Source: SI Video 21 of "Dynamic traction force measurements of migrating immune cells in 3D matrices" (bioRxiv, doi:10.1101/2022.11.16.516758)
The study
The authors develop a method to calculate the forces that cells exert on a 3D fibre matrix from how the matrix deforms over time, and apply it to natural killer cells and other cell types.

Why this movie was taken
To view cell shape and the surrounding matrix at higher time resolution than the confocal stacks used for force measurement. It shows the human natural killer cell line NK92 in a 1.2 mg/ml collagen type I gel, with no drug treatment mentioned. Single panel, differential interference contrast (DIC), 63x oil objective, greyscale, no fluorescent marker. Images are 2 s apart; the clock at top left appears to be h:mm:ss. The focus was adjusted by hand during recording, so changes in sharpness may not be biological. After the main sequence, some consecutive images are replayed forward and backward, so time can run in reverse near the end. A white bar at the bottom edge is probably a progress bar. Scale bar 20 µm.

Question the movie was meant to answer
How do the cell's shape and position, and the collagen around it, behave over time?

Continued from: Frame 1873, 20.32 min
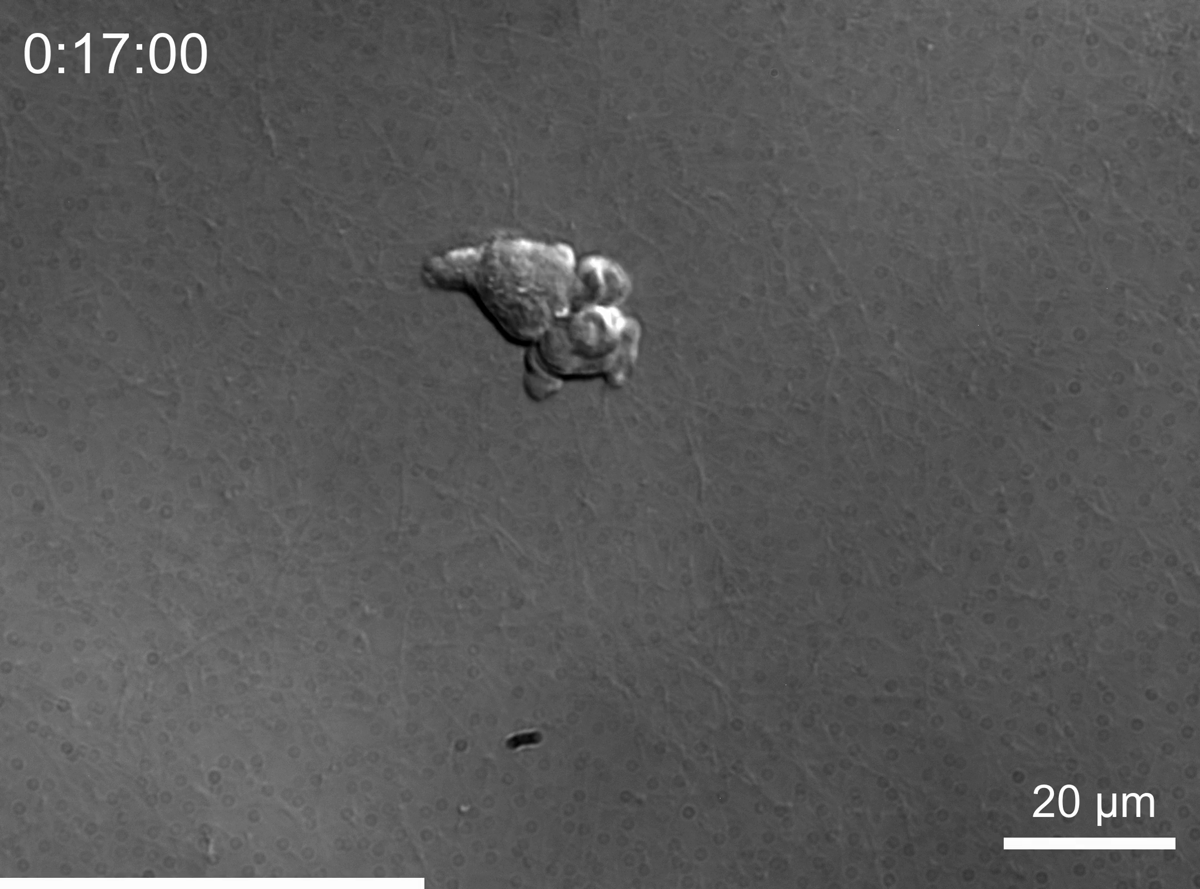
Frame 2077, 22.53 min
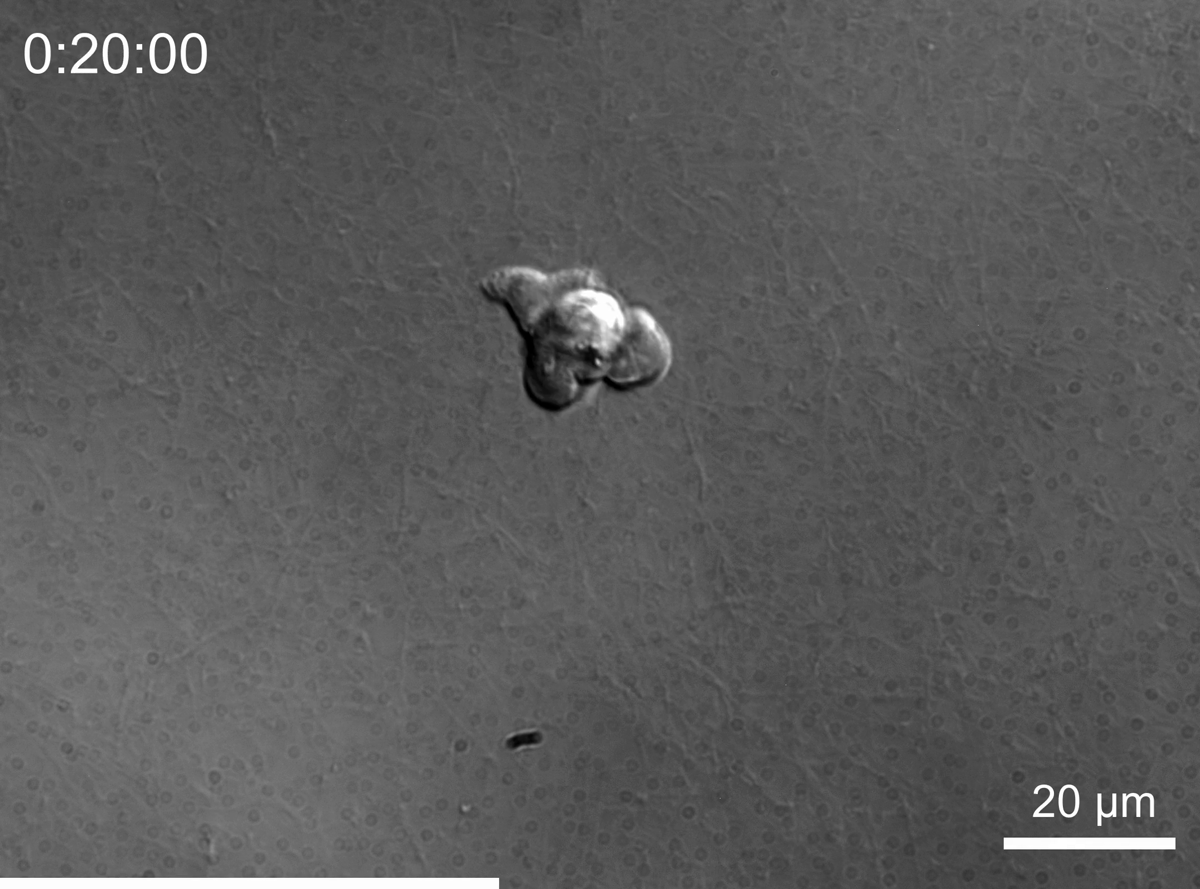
The NK92 cell is still shown in back-and-forth pairs one minute apart, now from 17:00 to 20:00, and it converts its fast rear haul into several lobes, only some of which survive. The tail tip advances about 2 µm in the first minute and roughly 5 µm in the second, as the rear body empties to a wedge. By 20:00 the tip has gained nothing more and may even have eased back about 1 µm, so the retraction seen at 19:00 soon stopped.

The upper bud, swollen outward about 3 µm by 19:00, is gone from profile by 20:00. Meanwhile the small lower bud becomes a broad lobe, and the leading lobe advances about 1 µm. Granules move about 3 µm through the central body to the cleft at the leading lobe's base. The failed bud's cytoplasm was probably squeezed into the survivors as its cortex re-formed and contracted, although movement out of plane could contribute.

Collagen ahead is drawn in about 0.1 µm more by 18:00 and then stays close, about half a micrometre nearer than at 13:00. Fibrils behind the tail go the other way, losing their forward displacement between 18:00 and 19:00 as the tail races in. The rear has therefore let go while the front still holds.

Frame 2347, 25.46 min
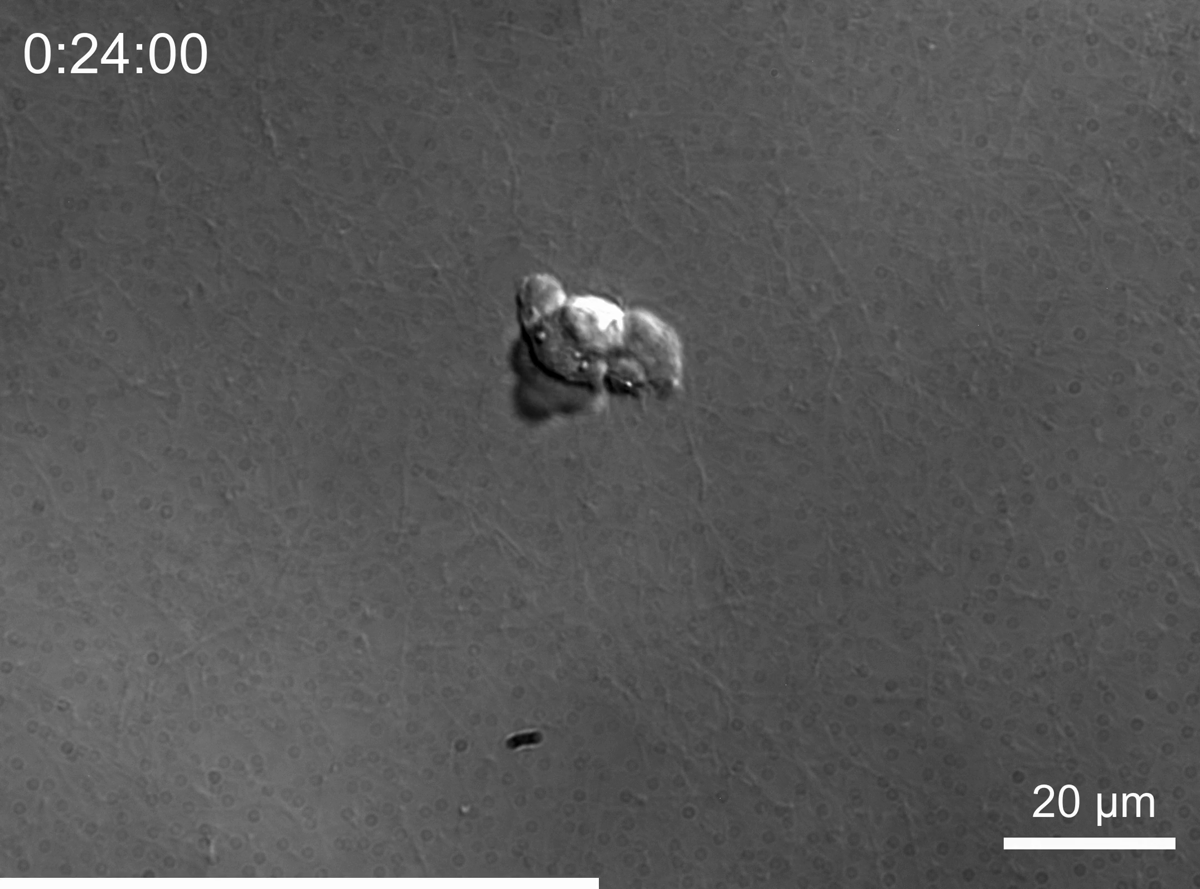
The replayed cell slackens its grip on the gel and uses the pause to redistribute cytoplasm. Between 20:00 and 22:00, the tail tip retracts about 3 µm and its ragged wedge becomes a small knob. The leading lobe gains only about 1 µm, so the lower lobe probably takes much of the volume. That lobe widens and blurs while the fibrils stay sharp, which suggests growth out of plane.

Over the same two minutes, collagen on both flanks springs back away from the cell by 0.2–0.4 µm, while fibrils directly ahead stay partly drawn in. From 22:00 to 24:00 the gel hardly moves, and the overall outline shifts by about 1 µm or less. Falling traction and stalled advance thus go together, as expected if myosin II contraction drops or front attachments slip.

The edges still reorganise. The tail knob becomes rounder and fuller, perhaps a rear bleb, and the leading lobe's smooth margin turns angular with a ragged lower edge, as when a bleb's cortex contracts or actin ruffles form. Granules now lie beyond the cleft, along the leading lobe's lower edge, while others stay in the body, so organelle transfer is partial. The cleft persists.

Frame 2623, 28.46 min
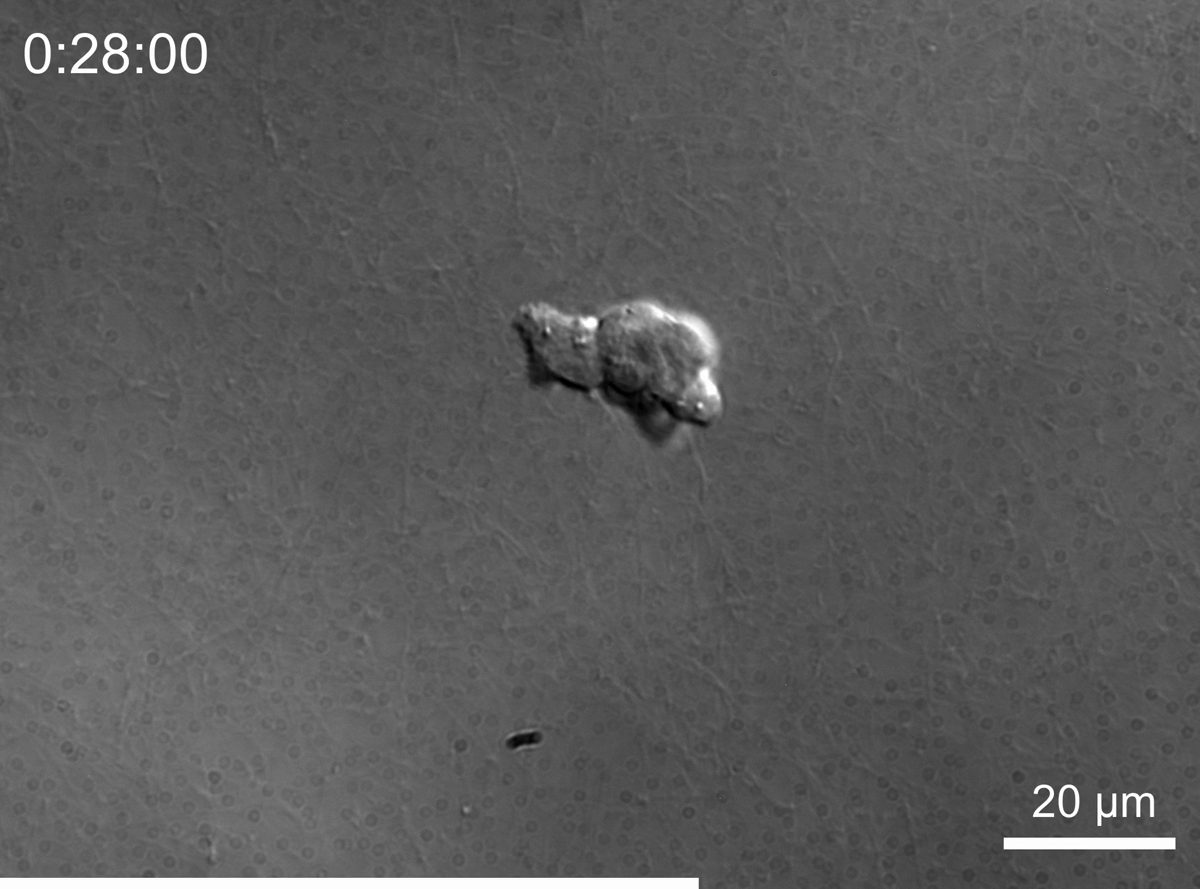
The replayed cell ends its pause by contracting against the gel again and moving most of its visible volume through the cleft. Between 24:00 and 26:00 the leading edge gains under 1 µm, while the round tail knob flattens into the rear and the leading lobe's lower edge folds into thin ridges. The knob therefore looks short-lived, as a rear bleb would be, and the ridges could be a crumpling bleb cortex or actin ruffles.

By 28:00 the front has advanced roughly 4 µm more and the leading half is a broad, textured body. The smooth dome at the cell's centre and the blurred lobe beneath the rear are no longer seen; both probably fed this body, and the dome may have held the nucleus. A granule-bearing corner lobe and a new blurred lobe show the front splitting again.

Collagen barely moves until about 25:40, then is drawn toward the cleft from both flanks, by 0.3–0.4 µm at 28:00. The strand near the leading lobe moves a similar distance. The rear tip hardly advances and the cleft stays within about 1 µm, so myosin II probably squeezes an anchored or wedged rear through a gap whose fibres the cell is also pulling. Granules still in the rear show that the transfer is unfinished.

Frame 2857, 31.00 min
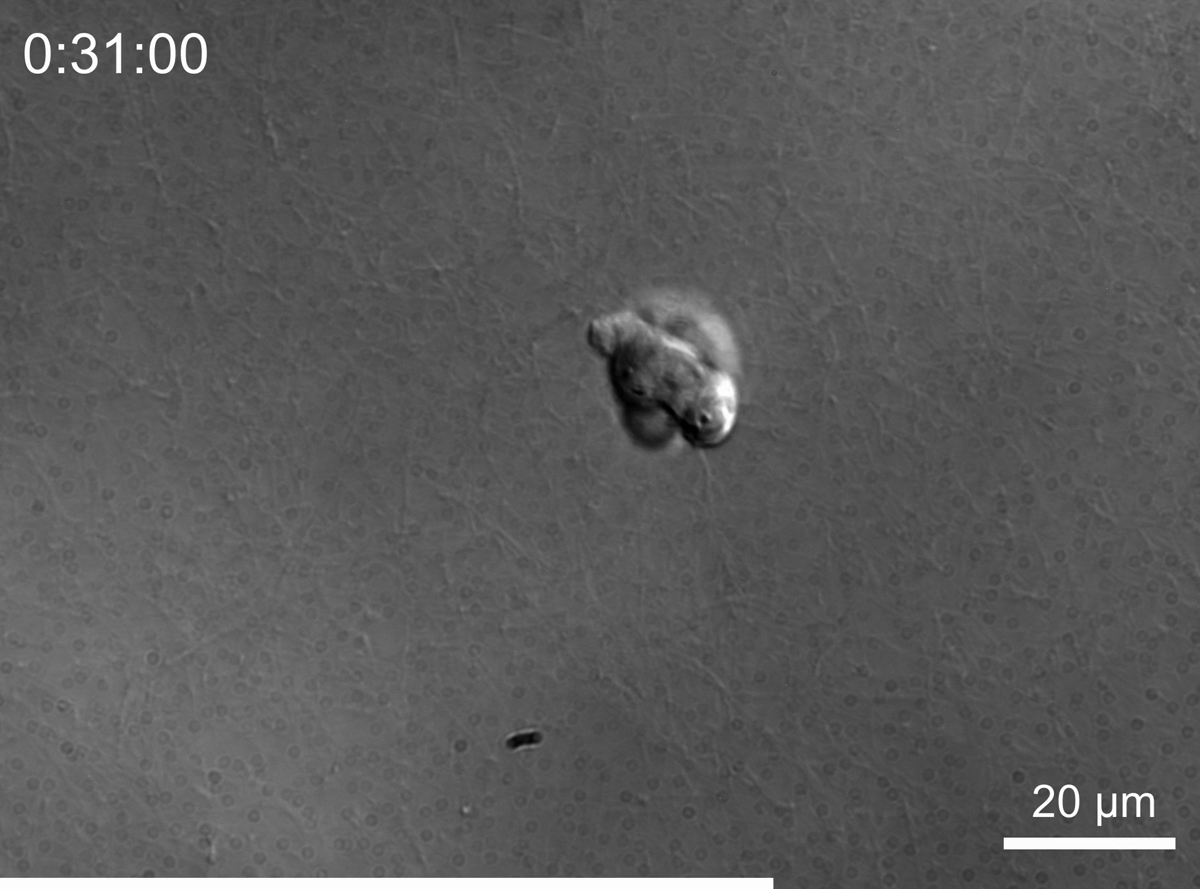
The replayed cell completes its passage through the cleft, with almost all of its body now beyond it and the gel ahead under load. The rear tip advances about 4 µm in the first minute, then 2–3 µm in each of the next two. By 29:00 the rear is a thin, ragged tail, and the body widens abruptly close to where the cleft had been. That fits a fixed gap emptying the rear better than a travelling constriction ring, and by 31:00 only a small knob remains behind it.

The cell shortens from about 24 to 18 µm, while the granule-bearing corner lobe broadens and advances about 2 µm. The upper body blurs from 30:00 while nearby fibrils stay sharp, so volume also goes into depth. Myosin II contraction probably drives this, with the front expanding less in this plane than the rear withdraws.

Collagen ahead of the front is drawn in by about 0.5 µm more between 28:00 and 30:00 and then holds, while one flank of the old cleft relaxes by about 0.2 µm. The pull has thus moved from the gap to the front. The strand at the corner lobe also stays closer to the cell, by more than half a micrometre since 24:00. A faint thread behind the tail could be a retraction fibre or collagen.

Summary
The NK92 cell moves through collagen by shifting cytoplasm between rounded lobes, drawing in its rear, replacing its fronts and pulling on the fibres in bursts. Myosin II contraction probably supplies both the pressure and the pull, and fibres or pores probably set the clefts. From 0:00 to 4:50 the body passes a narrow waist with little change in the gel. The cell then pauses, tests short-lived buds and builds a new front by 17:00 while the tail barely moves. From about 14:00 the gel is drawn in, and it stays so while the rear empties by 18:50, its tip moving about 7 µm in under two minutes. The gel partly relaxes from 20:00 to 22:00 and the cell stalls. A second pull begins near 25:40, and the rear passes a nearly stationary cleft by 31:00. Between 0:00 and 31:00 the cell centre moves roughly 28 µm, just under 1 µm/min. Refocusing at 31:20 shows a large lobe at another depth. The cell later rounds up, turns and branches again until 48:00, with weaker, local pulling. After a black break, images from 11:00 to 31:00 are replayed in forward and backward pairs one minute apart, so the eventual direction is unknown.

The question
The movie answers this well in one plane. Lobes form and disappear within minutes, and the rear advances in bursts, so net movement is intermittent (compare 0:00, 17:00, 19:00 and 31:00). The collagen responds: nearly still from 7:00 to 14:00, fibrils within 15 µm then move inward by about 0.35 µm on average by 17:00–19:00. They relax to about half that by 22:00, and are drawn in again from 25:40 to 30:00, by up to nearly 0.7 µm ahead of the front. The cell centre moves about 9 µm during each pull, but only 2–3 µm from 20:00 to 26:00 and under 1 µm from 7:00 to 14:00. The early advance, with less than about 0.2 µm of gel movement, shows that it can also move with little added pull in this plane. Displacement shows pulling but not its force; out-of-plane strain is unseen, and refocusing near 6:30, 31:10 and 41:40 breaks the comparison.

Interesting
1. Fibrils behind the tail are pulled forward by up to 0.27 µm, then spring back between 18:00 and 18:20 as the tail speeds up, while the front keeps its load. Release of a rear attachment is likely; a hooked fibre slipping free is possible. Fibroblasts in 3D collagen also pull fibrils from both ends (PMC4643399). Integrin blocking and a membrane label with fast 3D collagen imaging would test it.

2. Pull and advance rise and fall together (14:00–19:00 and 26:00–30:00, against the pause between). Contraction may drive movement, or a good foothold may allow both. The coincidence is clear in one cell, the cause is not. Myosin inhibition and force measurement across many cells would separate these.

3. Clefts stay within 1–2 µm of one place while cytoplasm and granules pass (20:00–28:00), and collagen on both flanks converges on the cleft as the second pull starts. Pinning by fibres is moderately likely, but a cortical ring could hold itself there. Imaging collagen, myosin II and the nucleus in 3D would decide, and show whether nuclear passage times the bursts.

